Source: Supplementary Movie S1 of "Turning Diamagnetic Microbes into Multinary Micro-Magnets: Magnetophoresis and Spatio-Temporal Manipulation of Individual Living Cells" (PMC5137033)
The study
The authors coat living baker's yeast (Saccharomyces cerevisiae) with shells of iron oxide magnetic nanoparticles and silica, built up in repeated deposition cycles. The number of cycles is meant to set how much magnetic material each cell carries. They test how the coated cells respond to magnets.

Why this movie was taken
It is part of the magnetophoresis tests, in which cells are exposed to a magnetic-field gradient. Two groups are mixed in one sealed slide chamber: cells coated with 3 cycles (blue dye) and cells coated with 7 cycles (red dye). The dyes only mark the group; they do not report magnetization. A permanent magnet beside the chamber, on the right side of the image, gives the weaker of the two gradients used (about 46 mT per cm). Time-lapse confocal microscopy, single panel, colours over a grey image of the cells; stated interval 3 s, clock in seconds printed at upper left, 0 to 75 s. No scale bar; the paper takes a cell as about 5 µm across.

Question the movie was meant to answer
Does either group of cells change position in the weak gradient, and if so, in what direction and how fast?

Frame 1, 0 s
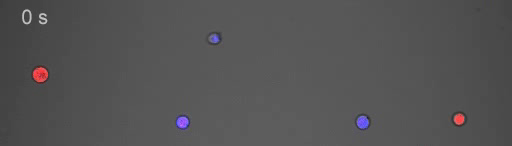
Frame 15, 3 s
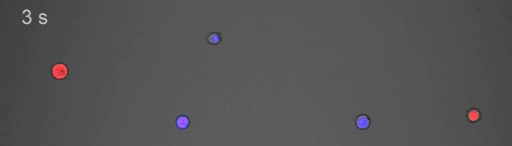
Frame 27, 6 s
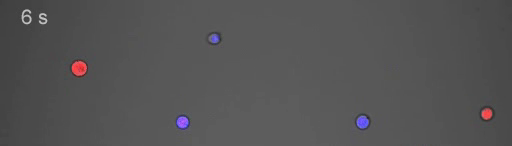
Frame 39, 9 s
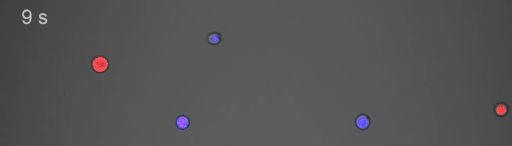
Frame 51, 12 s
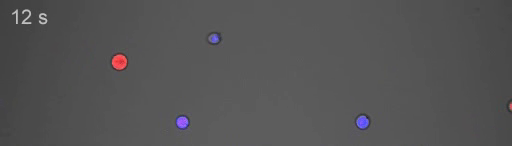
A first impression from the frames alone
Every 3-cycle cell is immobile and lacks visible jitter, while both 7-cycle cells move: the contrast may be about sticking as well as magnetic load. The 3-cycle cells show no independent displacement in 75 s, and one stays put through a collision. Low magnetic load would remove drift but not Brownian motion, so attachment to the glass is the best inference. If two of five cells were free regardless of coating, the chance that the free two would be exactly the 7-cycle pair is one in ten: suggestive, not proof. Coating number could alter adhesion directly through silica coverage or surface charge, or indirectly because a weakly pulled cell rests longer on the glass.

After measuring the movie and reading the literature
Three unmoved yeast cells look stuck in place
In one weak-field movie, all three lightly coated yeast cells lack even the random jiggling that free cells show, so they are probably held to the chamber surface, although the movie cannot show whether the thinner coating is the reason.

The tests that would settle cause, namely the same cells without a magnet, on passivated glass, or with the field raised during filming, are not in the paper's movies. What follows concerns three cells in one field.

A free yeast cell in water must jiggle. In the weak-field movie all 3 of 3 3-cycle cells fail to. The movie holds 26 images. After a shared half-pixel drift, these cells move no more than 0.2 px relative to one another in 75 s, with injected shifts recovered to about 0.01 px. With one tracker applied to every cell, their step scatter is 0.09-0.11 px. Free cells scatter by 0.95-1.44 px, including the 3 moving 3-cycle cells in the strong-field movie, as near-wall Brownian motion predicts. Simulated cells with the lowest diffusion measured in moving cells never looked this still; very strongly slowed diffusion is not excluded. In the one collision, the struck blue cell was not displaced.

A lower magnetic load does not remove Brownian motion. Nor should it remove drift: the paper's own speeds and moments imply about 0.9-1.5 um/s in the weak field, and 3-cycle cells are collected almost as quickly as 7-cycle cells in suspension. I conclude that these three cells are probably held at a surface (about 80%). The hold itself is inferred.

Whether coating number causes it is untested, and much speaks against a general effect. In strong field 3 of 4 3-cycle cells move; one, cut by the image edge, stays fixed. Pooled, 4 of 7 3-cycle and 0 of 4 7-cycle cells are fixed (p=0.11). Field strength splits the 3-cycle cells just as well, 3 of 3 against 1 of 4 (p=0.11). Zeta potential is negative for MSi[3] and slightly positive for MSi[7], the wrong order for simple attraction to glass. In the alignment experiments 3-cycle cells rearrange into chains under strong field. A chance stuck subset, a chosen field of view, or a reversible hold that a stronger pull overcomes all remain open. Frozen orientation had no usable control, and debris gave no clear flow test.

The source reports the immobility, prints this field in Fig 3c and plots zero with N=3, as evidence of graded magnetization. I found no mention of jitter or sticking. Surface effects on magnetophoresis (PMC13081117) and lost diffusion as a mark of adhesion (PMC5491521) are known. What is left is a modest caution: in the movie shown, the weak-field zero is probably not a clean reading of magnetic load.

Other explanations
1. Low magnetic load only (paper's reading): about 12%. For: Fig 3d zero bar, N=3; 3-cycle cells move under the strong magnet and hardly chain in weak field (Figs 4d, 5b). Against: missing jitter in 3 of 3, no push in 1 of 1 collision, 0.9-1.5 um/s expected.
2. Compression or repeated frames create stillness: <3%. Against: 26 distinct images, common half-pixel drift recorded, injected shifts recovered, free cells in the same file fluctuate.
Forms of the best explanation, not mutually exclusive:
3. Reversible hold with a force threshold: about 20%. For: fixed 3 of 3 in weak, 1 of 4 in strong (one-sided Fisher p=0.11); one S2 cell pauses for one interval. Against: 0 cells seen to come loose; different cells in the two movies.
4. A permanently stuck subset plus chance, choice of field, or mobile cells having left: about 40%. For: one 3-cycle cell stays stuck in strong field. Against: Fig 3d N=3; no free 3-cycle cell enters in 75 s.
5. Coating number changes adhesion: about 12%. For: 4 of 7 against 0 of 4. Against: p=0.11, zeta sign, S2 and Figs 4-5. Shell roughness (Fig S6) could act either way.
6. Bulk flow moves red cells past blue ones: about 3%. Against: the two meet at about one height; authors say reversing the magnet reverses motion (data not shown). My debris test of flow was too faint to decide.

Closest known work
Nearest: PMC13081117 (opened, keyword passages): magnetic beads moved close to a surface have speeds that depend on surface chemistry, and repulsive zeta is said to prevent adhesion and immobilization. Same: the surface as well as magnetic load sets magnetophoretic motion. Differs: beads, traveling-wave drive, mobile particles.
PMC5491521 (opened, keyword passages): bacteria adhering to glass show confined Brownian motion of tens of nm. Same: lost diffusion marks adhesion. Differs: bacteria, no magnet, finer tracking.
PMC5137033 (source, opened): same cells, reports the immobility without jitter.
PMC8307641 and PMC3486989: listings only, not opened.
Left as new: only the application, that 3 of 3 cells behind this weak-field zero show no free diffusion. A last search found nothing closer.

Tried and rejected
Compression freeze: rejected. Rotation as proof of attachment: dropped, no working positive control. Debris as flow tracer: inconclusive. Collision: one oblique contact, gives only a bound. Charge-based sticking of 3-cycle cells: measured zeta goes the wrong way. Fisher tests on coating and on field: both p=0.11, neither decides. The first reader's refuter (normal Brownian motion in 3-cycle cells) did not occur in S1 but did in S2, so the attachment claim survives for three cells and the coating claim is weakened. The one-in-ten estimate is arithmetically right for S1 alone.

